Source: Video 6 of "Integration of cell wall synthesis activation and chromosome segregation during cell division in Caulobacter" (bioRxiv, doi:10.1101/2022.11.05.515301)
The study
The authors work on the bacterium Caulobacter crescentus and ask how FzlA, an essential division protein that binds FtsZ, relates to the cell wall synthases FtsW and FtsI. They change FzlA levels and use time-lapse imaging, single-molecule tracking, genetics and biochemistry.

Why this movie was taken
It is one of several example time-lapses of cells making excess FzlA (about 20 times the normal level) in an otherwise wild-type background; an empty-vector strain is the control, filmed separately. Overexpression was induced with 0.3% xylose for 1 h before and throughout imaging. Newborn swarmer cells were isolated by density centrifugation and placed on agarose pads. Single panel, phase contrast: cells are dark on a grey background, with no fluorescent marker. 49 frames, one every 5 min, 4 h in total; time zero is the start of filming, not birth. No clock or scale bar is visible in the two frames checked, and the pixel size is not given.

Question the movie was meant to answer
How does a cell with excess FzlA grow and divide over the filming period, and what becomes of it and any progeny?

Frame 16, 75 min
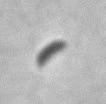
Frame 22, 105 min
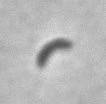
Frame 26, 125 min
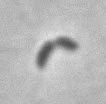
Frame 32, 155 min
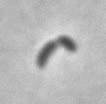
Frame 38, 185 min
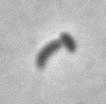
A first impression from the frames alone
Both halves shrink and darken together within one 5-minute interval. Seen: between 135 and 140 min the shorter half loses about a tenth of its length and the longer half about 6%. Both outlines become darker and more compact after weeks-slow, steady lengthening is replaced by this single step, while the pad texture looks unchanged. Darkening roughly in proportion to lost area suggests the same dry material in less volume. The earlier notes report the same drop in companion overexpression movies and not in the control cell. Inference: a brief loss of turgor or a leak as the envelope closes, perhaps because excess FzlA drives septal synthesis into a weak final closure. That both halves respond together suggests either that they still shared a compartment or that both new poles failed at once. A focus or tilt change is the main alternative.

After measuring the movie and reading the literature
Both daughters shrink abruptly in three failed divisions
In 3 of 3 example films of bacteria that fail at division while making too much FzlA, the two nearly separated daughters shorten and darken together within 5-10 minutes as growth stops or slows, while the one control cell filmed shows no such step.

What could not be tested comes first. These movies carry no membrane or leakage marker, show three cells chosen because their divisions failed, and offer one control cell. What is seen is a step in size and darkness; its cause is inferred.

Caulobacter cells with about 20 times the normal FzlA sometimes die as they divide, and the preprint sorts the failures into both daughters halting, one halting, or one lysing. The first reader saw both halves of the "one halts" cell shrink and darken in one interval. That is correct. Between 135 and 140 min the short half loses 9% of its area and the long half 6%, mainly in length, while their interiors darken by 12% and 6% and summed contrast falls 1%. The loss appears at every threshold tried, though it is small at high fixed thresholds, which darkening offsets.

The step occurs in 3 of 3 lethal movies and 6 of 6 daughters. In Video 5 both halves lose about 10%, in the same two steps; in Video 7 they lose 14% and 5%. It is absent in 1 of 1 control division. Growth changes with it: over the next 30-60 min, 5 of 6 halves grow at -4 to 4%/h, against 34-50%/h before. The sixth, the long half of Video 6, pauses, lightens and recovers. The longer half in Video 7 later grows slowly, and its sister fades 30-40 min after the step, so visible lysis comes late.

Focus is unlikely: blur does not reproduce the change, although background texture falls 5-6% in the main movie. Tilt is unlikely: the far poles sharpen in 5 of 6 halves and blur in none.

The best reading is sudden loss of water or turgor. A leak at the division site is plausible but unlocalised, and in Video 7 the neck looks closed 10-15 min earlier. The link to FtsW/FtsI activity is untested. DNA damage is a weak candidate, since its rise in this background is not significant (Fig. 9B). Within a cell the harder-hit daughter fares worse in 2 of 2 unequal pairs, too few to claim a rule, and the size of the loss does not predict fate between cells.

The paper reports the fates, not this step, in the text searched and Figs 1, 6, 9 and S1. The nearest known result is E. coli under LL-37, where shrinkage accompanies membrane leak and dividing cells are hit first. What is left as new is the paired step in a failing Caulobacter division. The deciding test is unselected overproduction and control divisions filmed faster with a leakage dye.

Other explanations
1. Focus change, about 4%. For: edges sharpen as cells darken; main-movie background texture falls 5-6% at the step. Against: length falls while width barely changes; simple blur fails to reproduce it, though real phase-contrast defocus is not Gaussian; debris in Video 7 shows no abrupt step (21.1 to 20.4), and a neighbour cut by the frame edge in Video 5 does not shrink or darken.
2. Tilt of the halves, about 6%. For: shortening at constant width. Needed test, now run: tilt should blur the raised distal pole. Pole edge gradient rose in 5 of 6 halves and was unchanged in 1 (Video 7, longer half), against tilt. Darkening alone also raises the gradient, so tilt is not fully excluded.
3. Normal relaxation at the end of division, about 7%. Against: absent in 1 of 1 control division. One control is weak, and successful overproduction divisions were not available.
4. Energy or ion-gradient collapse as the upstream cause, then water loss without a mechanical hole, about 25% (overlaps the best explanation). DNA damage as the trigger is weakly supported: in the wild-type background used here Fig. 9B shows only a small, non-significant rise with FzlA excess (p = 0.10, 0.12).
5. Pad or medium change, about 2%. Events fall at 90-100, 105-110 and 135-140 min; the Video 5 neighbour does not respond.

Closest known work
Nearest: PMC5509375 (opened, passages). E. coli treated with LL-37: outer-membrane leak almost always coincides with moderate shrinkage of cell length, inner-membrane permeabilisation with more shrinkage (attributed to osmolyte loss), growth halts, and septating cells are hit earlier. Same: abrupt shortening with growth arrest, dividing cells vulnerable. New here: no added peptide, Caulobacter, both daughters of one division in step, before visible lysis.
PMC4211646 (opened, passages): Caulobacter growth arrest after division under DNA damage, and 2.6% propidium-iodide-positive ftsWI* cells, read as envelope compromise. No shrinkage step in those passages.
PMC5760450 (opened, passages): FzlA and constriction rate; FzlA excess gave no marked length defect.
PMC5607218 (opened, passages): FtsEX and final separation in Caulobacter; chains with thin connections; no shrinkage in those passages.
PMC8372035 (opened, passages): turgor and beta-lactam lysis in E. coli.
The journal version of the source was not found by search.

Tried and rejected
Defocus by synthetic blur; drift, brightness, texture; duplicates (the file-wide jump at frame 3 is far from the events); neighbour and debris as references; tilt by pole sharpness; threshold choice; control and its later total area. My own earlier wording that the Video 7 longer half stopped growing was wrong: it is nearly flat for 30 min, then slow. An evenly shared collapse is not supported by the unequal losses. Video 6 values after frame 43 were not used because overlapping daughters swap labels. Ten literature searches found no report of this step in Caulobacter.

